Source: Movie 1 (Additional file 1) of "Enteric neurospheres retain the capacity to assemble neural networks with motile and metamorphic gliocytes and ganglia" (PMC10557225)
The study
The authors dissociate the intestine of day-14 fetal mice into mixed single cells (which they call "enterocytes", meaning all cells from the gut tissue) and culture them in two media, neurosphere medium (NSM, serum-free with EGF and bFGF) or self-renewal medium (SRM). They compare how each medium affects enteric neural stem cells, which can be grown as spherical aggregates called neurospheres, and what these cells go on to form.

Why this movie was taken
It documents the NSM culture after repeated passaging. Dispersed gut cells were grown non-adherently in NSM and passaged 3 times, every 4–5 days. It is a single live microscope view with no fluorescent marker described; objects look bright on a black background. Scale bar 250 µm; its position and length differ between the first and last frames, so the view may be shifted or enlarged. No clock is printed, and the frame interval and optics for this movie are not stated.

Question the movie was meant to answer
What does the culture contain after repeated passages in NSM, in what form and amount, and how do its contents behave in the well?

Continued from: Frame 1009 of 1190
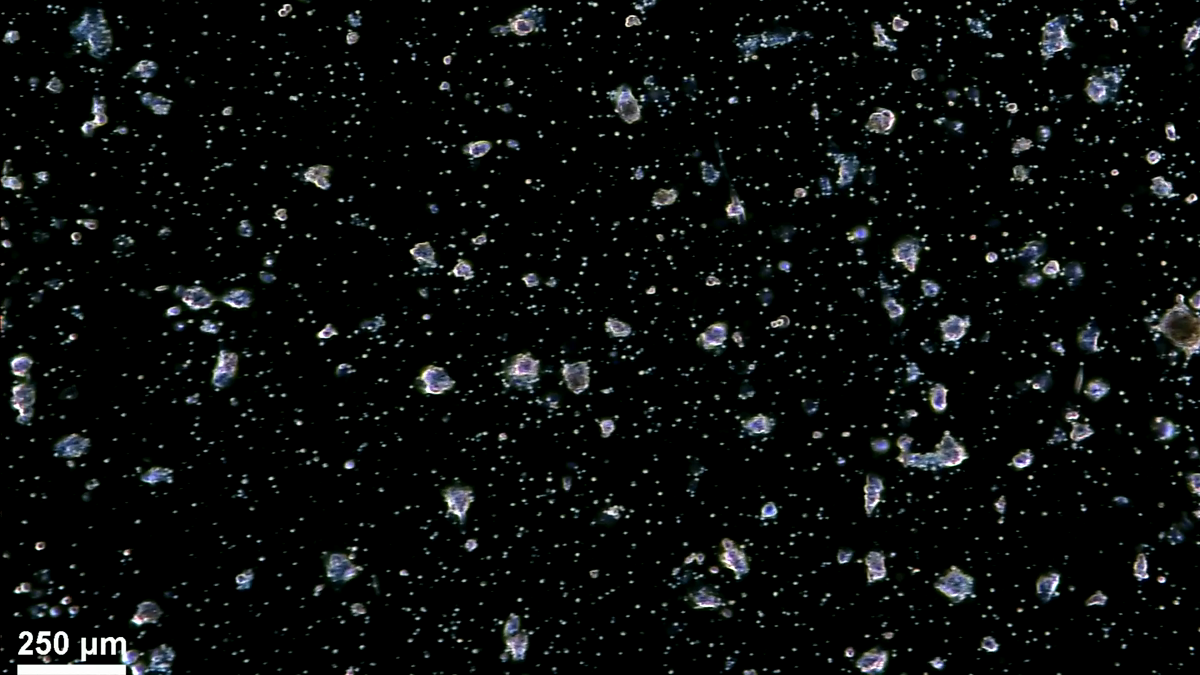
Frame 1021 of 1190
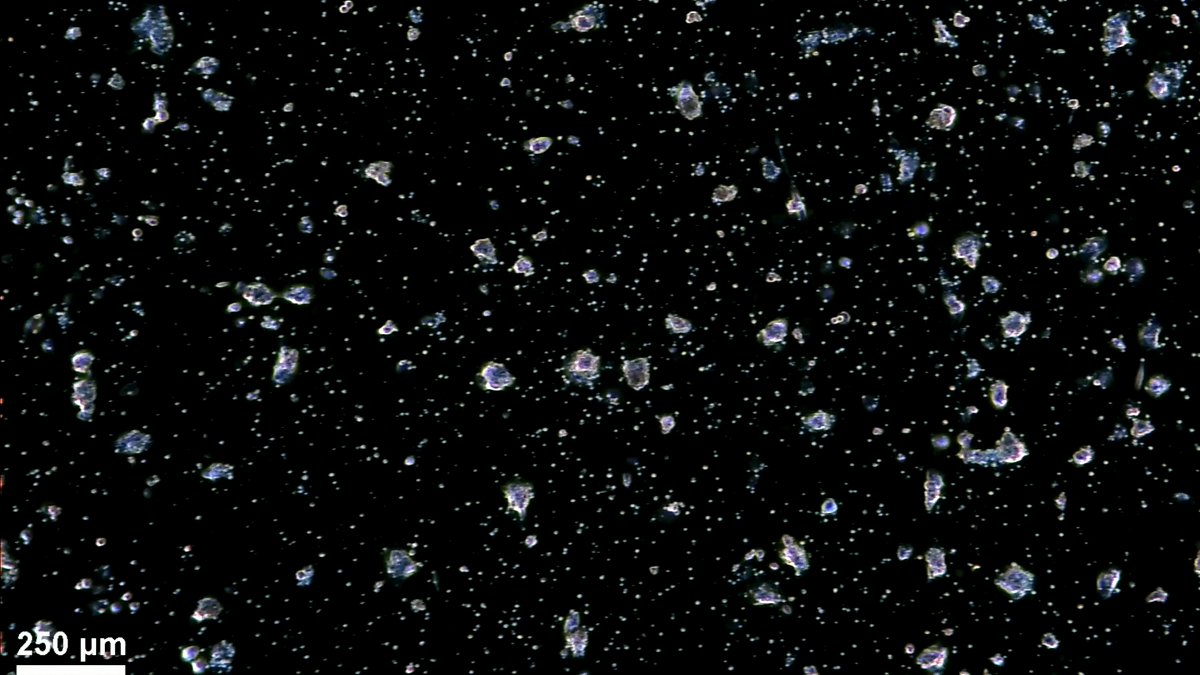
The culture does not visibly change over this short interval. The aggregates, the rounded single cells and the doublet all keep their spacing and orientation as the view moves only about 140 µm, carrying the opaque 110 µm aggregate out of sight. The doublet neither separates nor gains a member, and the granular bridge still joins its two brighter bodies. This says nothing about slow regrowth, since division and compaction normally take hours.

The two neighbouring 70 µm aggregates still have not merged, but their facing margins taper toward each other. A thin strand of cells or matrix may tether them, left from incomplete separation or formed on contact; it does not shorten or pull them closer. The newly exposed strip adds mainly a loose patch of separate, small bodies, each about 15–30 µm, and no large sphere, but so narrow a strip would usually hold none.

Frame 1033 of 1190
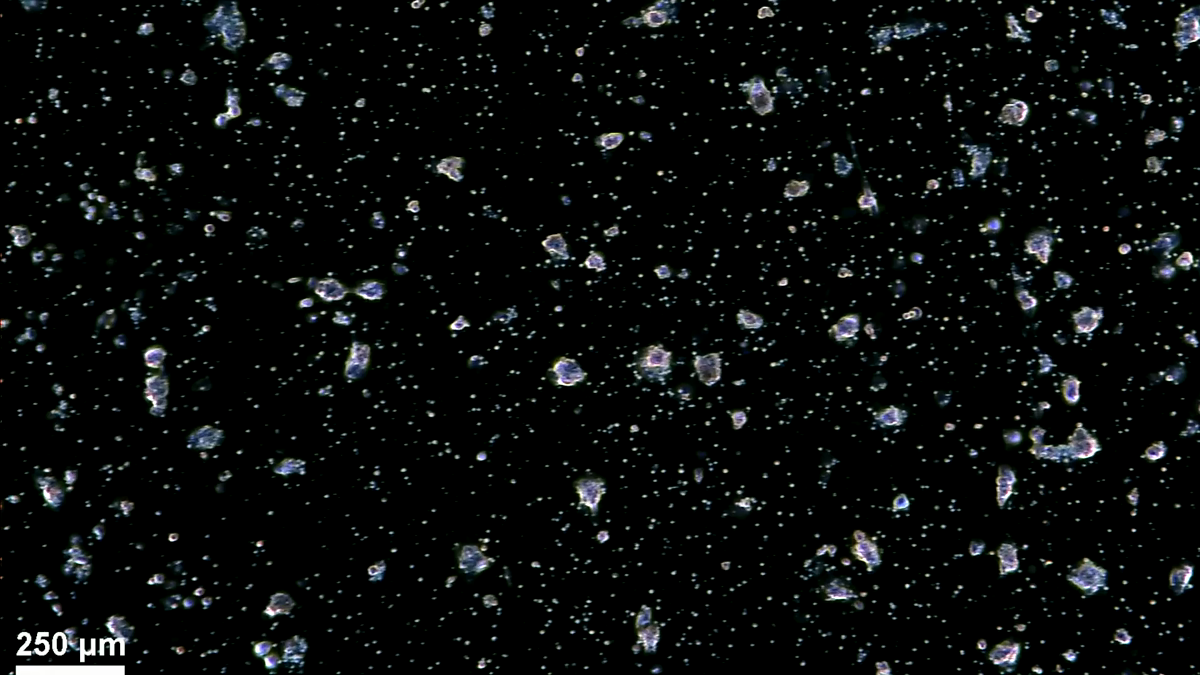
The culture again shows no growth, fusion or shedding. The view advances about 170 µm, and the doublet, the granular bridge and the tapered pair all keep their spacing and orientation. The possible tether between that pair neither shortens nor breaks, so there is no sign of active pulling over this interval. A slender body about 70 µm long, seen before it leaves view, does not turn or bend. It could be a stranded elongated cell or debris, and its stillness gives no evidence of crawling.

A column of rounded bodies about 150 µm long also stays joined end to end without rounding up. Its constrictions suggest small clusters stuck together or incompletely separated at passage, rather than one fully compacted neurosphere, though rounding would probably take hours. The newly exposed strip adds small clusters, one about 60 µm across, and loose granular material, but no large sphere.

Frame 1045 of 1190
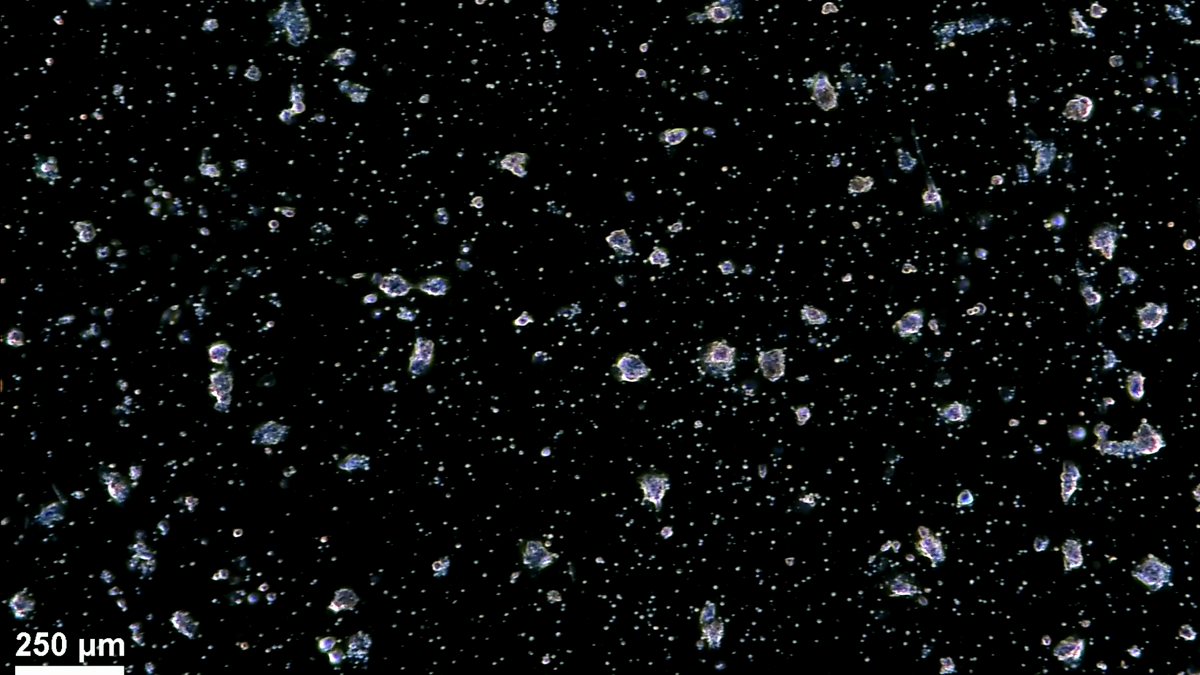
The culture shows no growth, fusion or shedding as the view advances about 150 µm. The doublet, the granular bridge, the column of rounded bodies and the tapered pair keep their shapes and spacing, and the smallest particles move in step with them. The population therefore still looks settled, and the interval is probably too short to judge proliferation.

A small bright aggregate already in view, only about 40 µm across, carries a faint, nearly straight strand along its axis, about 200 µm long overall, which neither bends nor extends. In the new strip, a loose, granular cluster about 60 µm across bears a shorter, thin projection. Both could be neurites or glial processes, but matrix threads or fibres that have trapped cells would look the same without a marker, and neither shows growth-cone-like advance.

The strip otherwise adds small, ragged clusters, mostly about 40–60 µm, some with fine particles around them. No large compact sphere appears, as expected of so narrow a strip, so this adds little about how often they form.

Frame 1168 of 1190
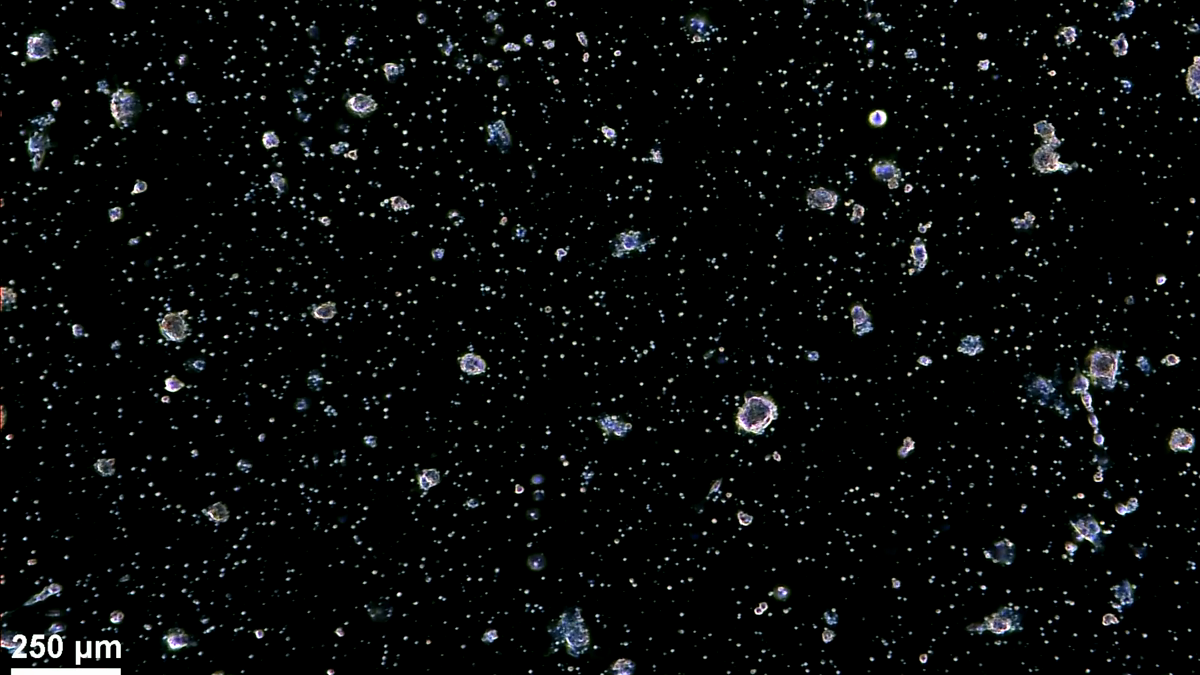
The culture shows no growth, fusion or shedding as the view crosses into a region with fewer aggregates. The tapered pair and the column of rounded bodies keep their form until they leave, and a loose mass about 120 µm long neither compacts nor disperses.

The new ground holds a rounded aggregate about 95 µm across, with a continuous bright rim and small bodies at its margin. This is among the more neurosphere-like bodies seen, suggesting strong cell-cell adhesion, though clonal growth and merging would look alike.

Beside another aggregate of about 75 µm, a beaded chain extends roughly 200 µm, its spindle-shaped bodies each about 30–45 µm long and tapering into thin links, with further bodies in line beyond a gap. Enteric crest cells migrate in chains in other work, but these beads neither advance nor change spacing, so cells strung on a neurite, matrix or fibre are equally plausible. Most other aggregates are about 30–60 µm, amid abundant single-cell-sized particles, so compact, neurosphere-like bodies persist as a minority.

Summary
Dissociated fetal gut cells in NSM receive EGF and bFGF, which in other work drive neural progenitors to divide. Without a surface to grip, dividing progenitors stay joined and round into neurospheres, and each passage tests which cells can rebuild them. After three passages, this culture is mainly single-cell-sized particles, about 8 µm across, among many aggregates, mostly about 30–80 µm (frame 1). Time can be given only by frame number, and successive frames mostly show new ground rather than later stages of growth; streaks that lengthen as the view speeds up suggest continuous recording, probably of less than a minute or so. Loose granular masses are present by frame 148 and recur at 442 and 679. The largest compact, sphere-like body, about 160 µm, appears by frame 442. Small clusters, a fine thread about 400 µm long and some slender bodies follow by frame 826. Doublets, columns and tethered pairs appear by frames 1009–1033, and a bright-rimmed 95 µm aggregate and a beaded chain by frame 1168. Throughout, cells and aggregates of every size keep their arrangement to within a few micrometres as the view moves, so the population is probably settled. No growth, division, fusion, shedding or migration is visible. The printed bar lengthens by about 18% while the cells do not enlarge, so sizes late in the movie may be understated, or early ones overstated, by that much.

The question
The movie answers partly. After three passages in NSM, the culture contains abundant single-cell-sized particles and many aggregates. Over some 45–65 mm² surveyed, aggregates wider than 50 µm number roughly 11 per square millimetre, and those wider than 100 µm about one, including loose clumps. Only about a quarter of those wider than 50 µm are rounded with smooth outlines; the rest are ragged, elongated or loose. Sphere-like bodies are therefore numerous across the well, though large, compact ones are a minority. The contents look settled and passive, moving together with the view (clearest from frame 511 to 532 and from 1009 to 1045), but weak attachment cannot be excluded. Without markers, viability stains, a time base or an SRM comparison, the movie cannot establish neural identity, how many particles are alive, or whether yield is high or low or changed with passaging. Form alone does not settle identity, since non-crest gut cells make spheres of similar size and shape (PMC4370605).

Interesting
First, a beaded chain about 200 µm long lies beside an aggregate (frame 1168). It could be crest-derived cells linked along a neurite, or cells caught on matrix or a fibre. Confidence is high in the chain and low in its identity. SOX10, p75 and TUJ1 staining, with hours of fixed-position imaging, would test this.

Second, loose granular material lies beside or joins compact bodies (frames 442, 679, 1021). Dying cells held by released DNA could be trapping survivors. Confidence is moderate that two textures coexist and low in the cause. Viability dyes, caspase staining and DNase treatment would separate death from weak adhesion.

Third, columns of bodies and a pair with tapering, facing margins (frame 1021) suggest that some aggregates form by joining or survive incomplete dissociation, rather than growing clonally. The study's companion time-lapse in NSM shows two neurospheres approaching and merging over hours, and other neural progenitors adhere lastingly after seconds of contact (PMC3367915), so joining is plausible here. Confidence is moderate that they are composite and low in the route. Mixing two differently labelled populations after verified dissociation, alongside single-cell wells, would test it.

